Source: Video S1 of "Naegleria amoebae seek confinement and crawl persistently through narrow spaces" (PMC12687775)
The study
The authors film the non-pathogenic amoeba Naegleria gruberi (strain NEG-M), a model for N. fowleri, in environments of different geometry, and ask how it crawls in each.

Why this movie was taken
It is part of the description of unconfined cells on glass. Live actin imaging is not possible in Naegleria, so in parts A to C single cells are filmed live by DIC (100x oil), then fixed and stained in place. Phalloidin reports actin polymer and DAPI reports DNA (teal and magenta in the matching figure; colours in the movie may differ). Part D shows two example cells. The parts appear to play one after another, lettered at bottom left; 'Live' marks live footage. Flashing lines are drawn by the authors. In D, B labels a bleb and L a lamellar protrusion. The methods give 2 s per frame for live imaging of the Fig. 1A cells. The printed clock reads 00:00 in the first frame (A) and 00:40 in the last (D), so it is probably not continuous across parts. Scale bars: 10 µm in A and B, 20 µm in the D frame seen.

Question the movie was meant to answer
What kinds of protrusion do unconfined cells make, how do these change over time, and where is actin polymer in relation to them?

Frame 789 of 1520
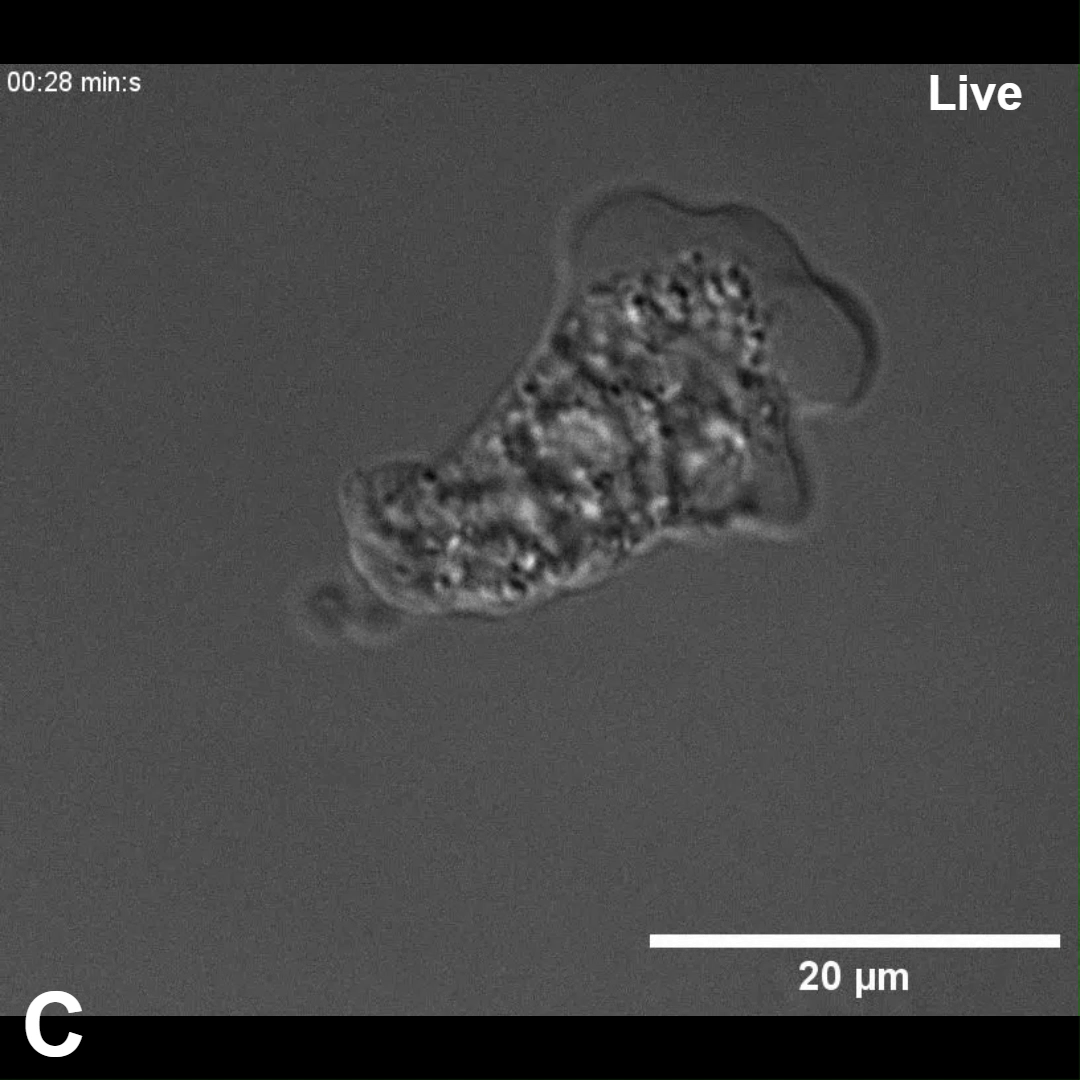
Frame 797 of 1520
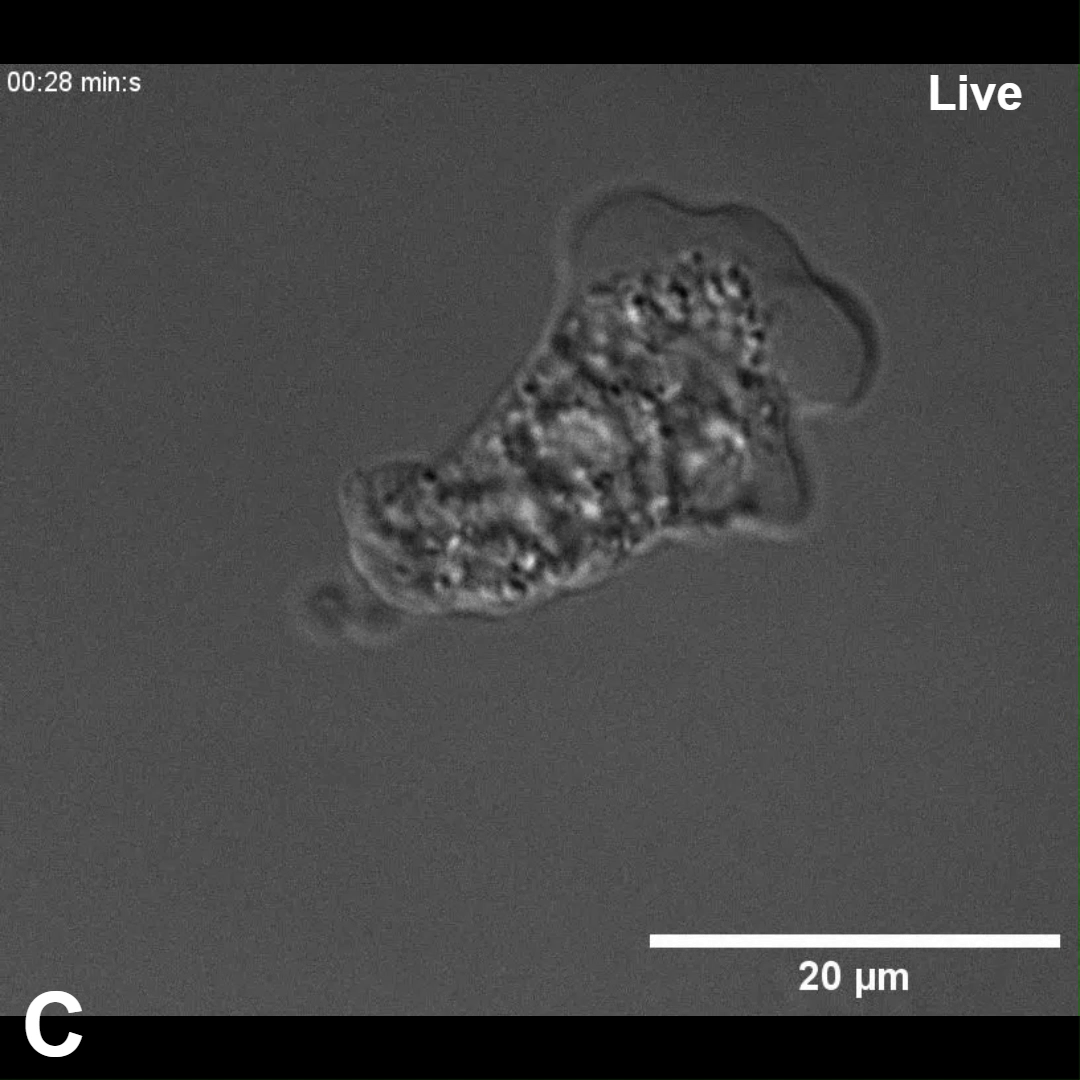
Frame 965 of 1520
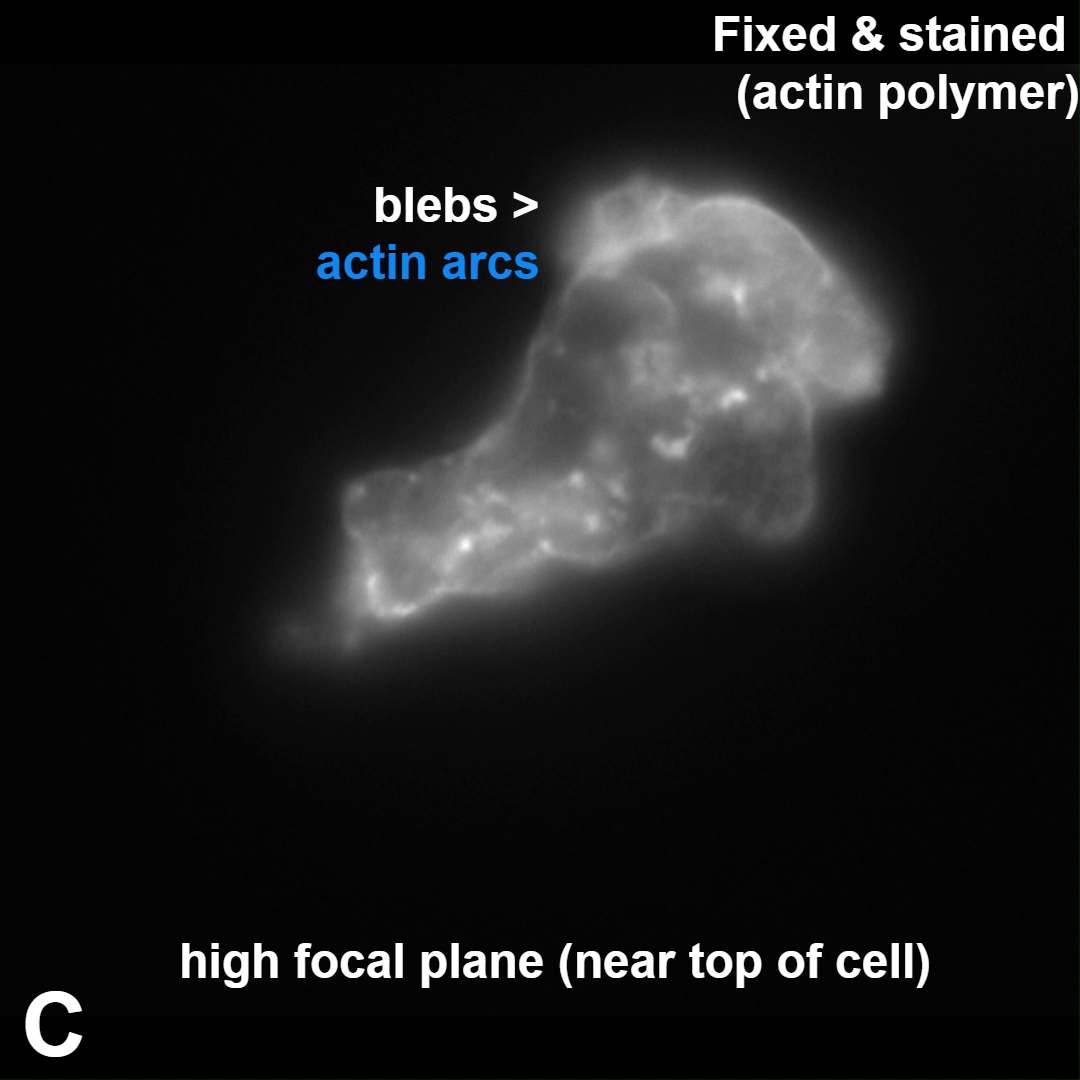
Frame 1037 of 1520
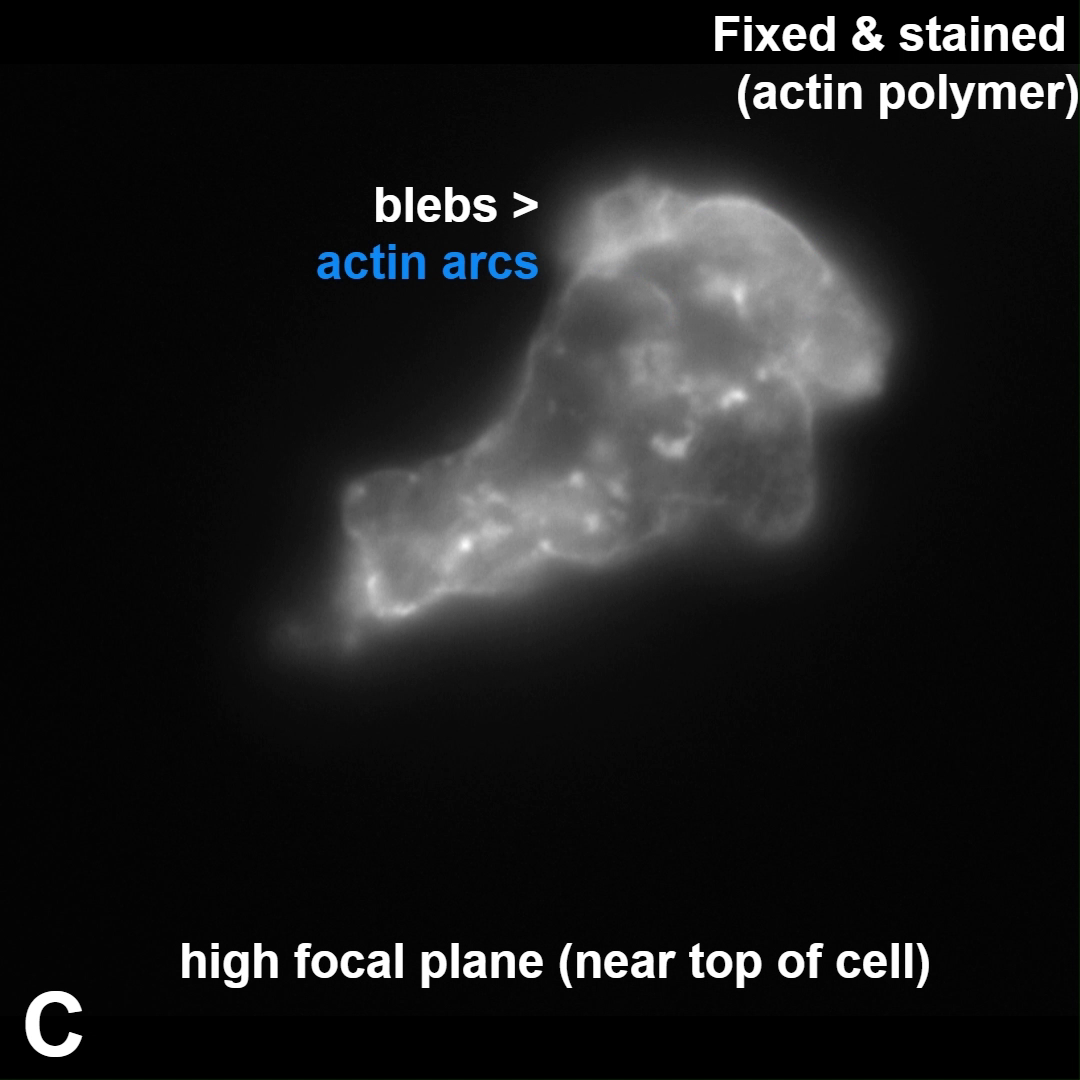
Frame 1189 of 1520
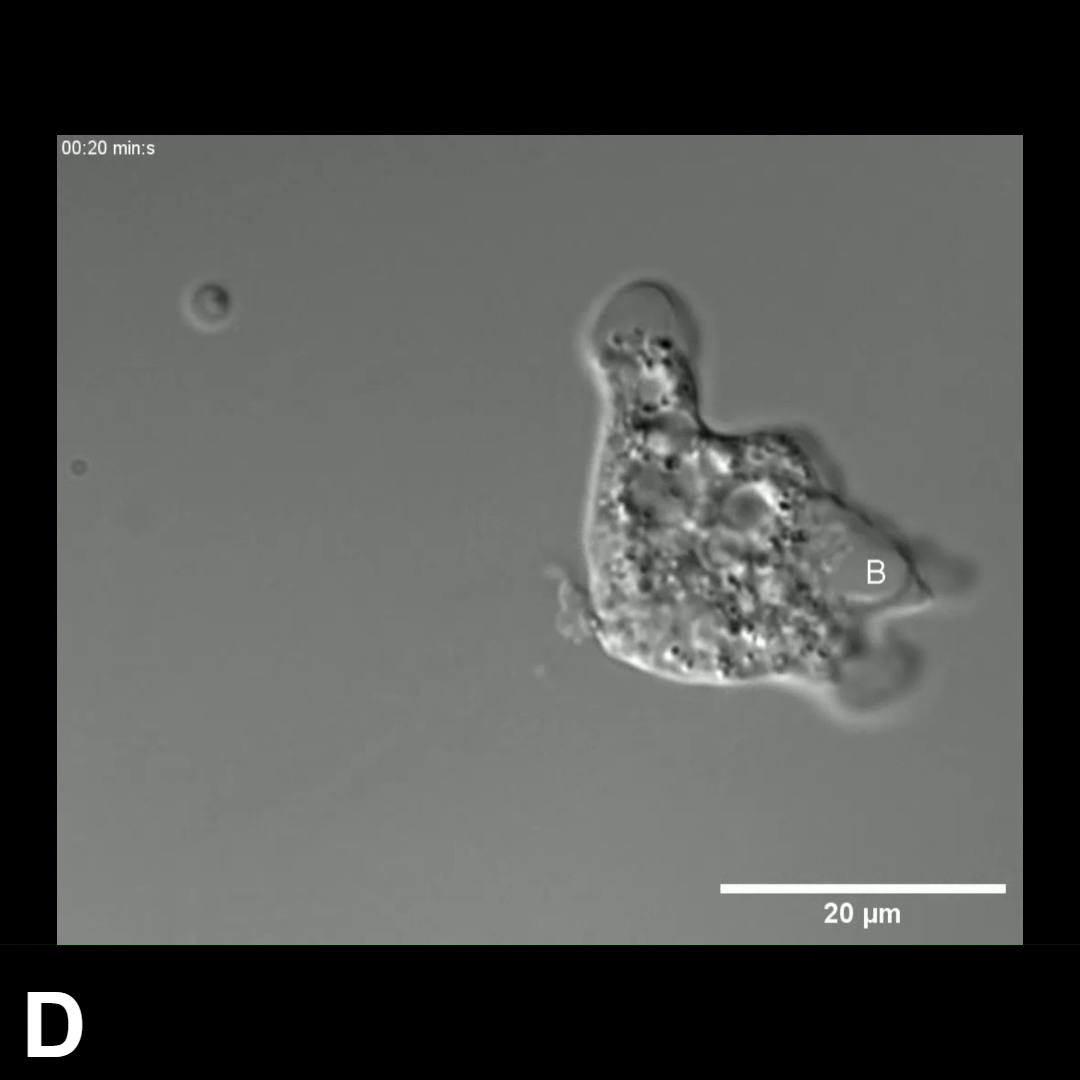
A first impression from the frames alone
One front carries an actin-filled sheet below and bleb-like domes with arcs above. Near the glass, actin fills the frontal sheet. Near the top, smooth domes and curved actin lines are labelled blebs and arcs in the same fixed cell. In plan view, protrusion type would then partly depend on which height is in focus. Inference: adhesion and substrate-proximal nucleation favour sheets below, while unattached dorsal membrane detaches under pressure. If general, a cell classified by single-plane DIC as switching modes may be running both at once.

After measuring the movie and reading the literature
Actin sheet below, bleb arcs above, one amoeba
In one fixed crawling amoeba the front looks like an actin-filled sheet when focused near the glass and shows curved actin lines when focused higher, which the authors already report; two widefield images of one cell cannot show whether sheets and blebs really run at different heights at once.

The deciding tests are missing: there are no optical sections, no membrane dye, and only 1 cell is shown at two heights. Vertical layering is therefore untested. My own alternative also failed to repeat in a second cell.

What is seen. The amoeba in part C was filmed, fixed and stained for actin polymer. Near the glass its front is a bright textured sheet, 155-165 grey levels against 85 in the cell body. Higher up, curved ridges appear at all three places the authors drew, also in frames without the drawn lines. So the two planes do differ.

What is not seen is bleb domes above the sheet. The region under the distal arc keeps 92% of the sheet's brightness; fine texture drops in two of three sheet regions, as defocus would give. The distal arc is the front's margin and is visible in both planes, about 0.65 µm apart. The other two arcs have no low-plane ridge in place, though displaced counterparts are possible. The proximal arc lies behind the sheet, and a rounded actin-poor side lobe is visible in the low plane, so bleb-like shape is not confined to the top.

Could the arcs be traces of earlier blebs? Overlaid on the live frames, the distal arc best fits the edge at 00:20 and the proximal arc the edge at 00:16. Such scars last tens of seconds in Dictyostelium. But only 1 of 5 arcs beats a shifted-and-rotated null (C: 0.017, 0.18, 0.82; B: 0.545, 0.421), and that one does not survive correction for five tests and also fits later edges. I keep this reading as the likeliest at about 40%, mainly because it is the standard view of arcs, with one rounded blurred front at 30% and true layering at 20%. All are inference.

The source paper already reports the observation: the Video S1C caption places an actin-rich lamellar protrusion towards the bottom and an arc and cortex consistent with blebbing towards the top. The text says both kinds form simultaneously from different regions and calls arcs remnants of earlier blebs. Figs 1, 2, 4 and S1 show no height-resolved actin. Only the suggestion that single-plane scoring misses layered cells, and that adhesion sets the height, was not found there; neither is tested. Video S2 has no actin.

Verdict: a real difference between planes in one cell, reported by the authors, with the wider claim undecided.

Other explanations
1. One rounded actin-rich front seen in widefield at two heights, about 30%. For: 92% of brightness persists, texture falls in 2 of 3 regions, the distal margin is in both planes 0.65 µm apart, and the other arcs have possible displaced low-plane counterparts. Against: the short and proximal ridges have no low-plane ridge in place.
2. True vertical layering with simultaneous dorsal blebs (first reader), about 20%. For: the authors' labels and caption; ridges differ by plane. Against: no actin-poor dome resolved, proximal arc behind and not above the sheet, bleb-like lobe visible in the low plane, 1 cell.
3. Fixation or annotation effects, about 10% together. Against annotation: ridges exist in undrawn frames. Fixation: part C shows no fixed DIC, so it cannot be excluded.
Adhesion favouring sheets below is untested; nothing here measures adhesion or nucleation.

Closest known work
Nearest: PMC12687775 (opened), the source itself, same cell and same statement. Left as new: only the untested idea that single-plane scoring misses layered cells.
PMC13598255 (opened, passages): peer-reviewed version, same caption.
PMC7007555 (opened, passages): Dictyostelium blebs leave F-actin scars lasting tens of seconds; paxillin adhesions disperse under load. Differs: organism, load, no sheet-below/bleb-above claim in passages read.
PMC13064307 (opened, passages): coronin-null Dictyostelium has rounded hyaline protrusions full of F-actin, so a round outline alone does not prove a bleb. Differs: mutant.
PMC7425996 (opened, passages): adhesion stimulates Scar/WAVE phosphorylation; scar-null cells move mainly by blebs. No height comparison found.
PMC5010735 and PMC5800805 (opened, passages): bleb versus actin-rich protrusions; nothing on height found.
Tyson 2014 and Zatulovskiy 2014: not opened.

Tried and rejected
Former-edge test on cell B's 2 arcs: no match (p=0.545, 0.421). In that run the scale bar was over-read (196 px, apparently including the part letter, where about 154 is expected), so the null and search range were somewhat wider than intended; p values are approximate. Automatic DIC outline segmentation failed and was discarded. First plane registration included text labels; the text-free repeat gave 2-8 px with almost no gain in correlation, so no shift was applied and offsets below about 0.4 µm are not interpreted. The B-arc and C-arc nulls include granular cytoplasm, which scores highly and makes them conservative. Seven literature searches showed no title or opening describing the layered arrangement; a limited search.

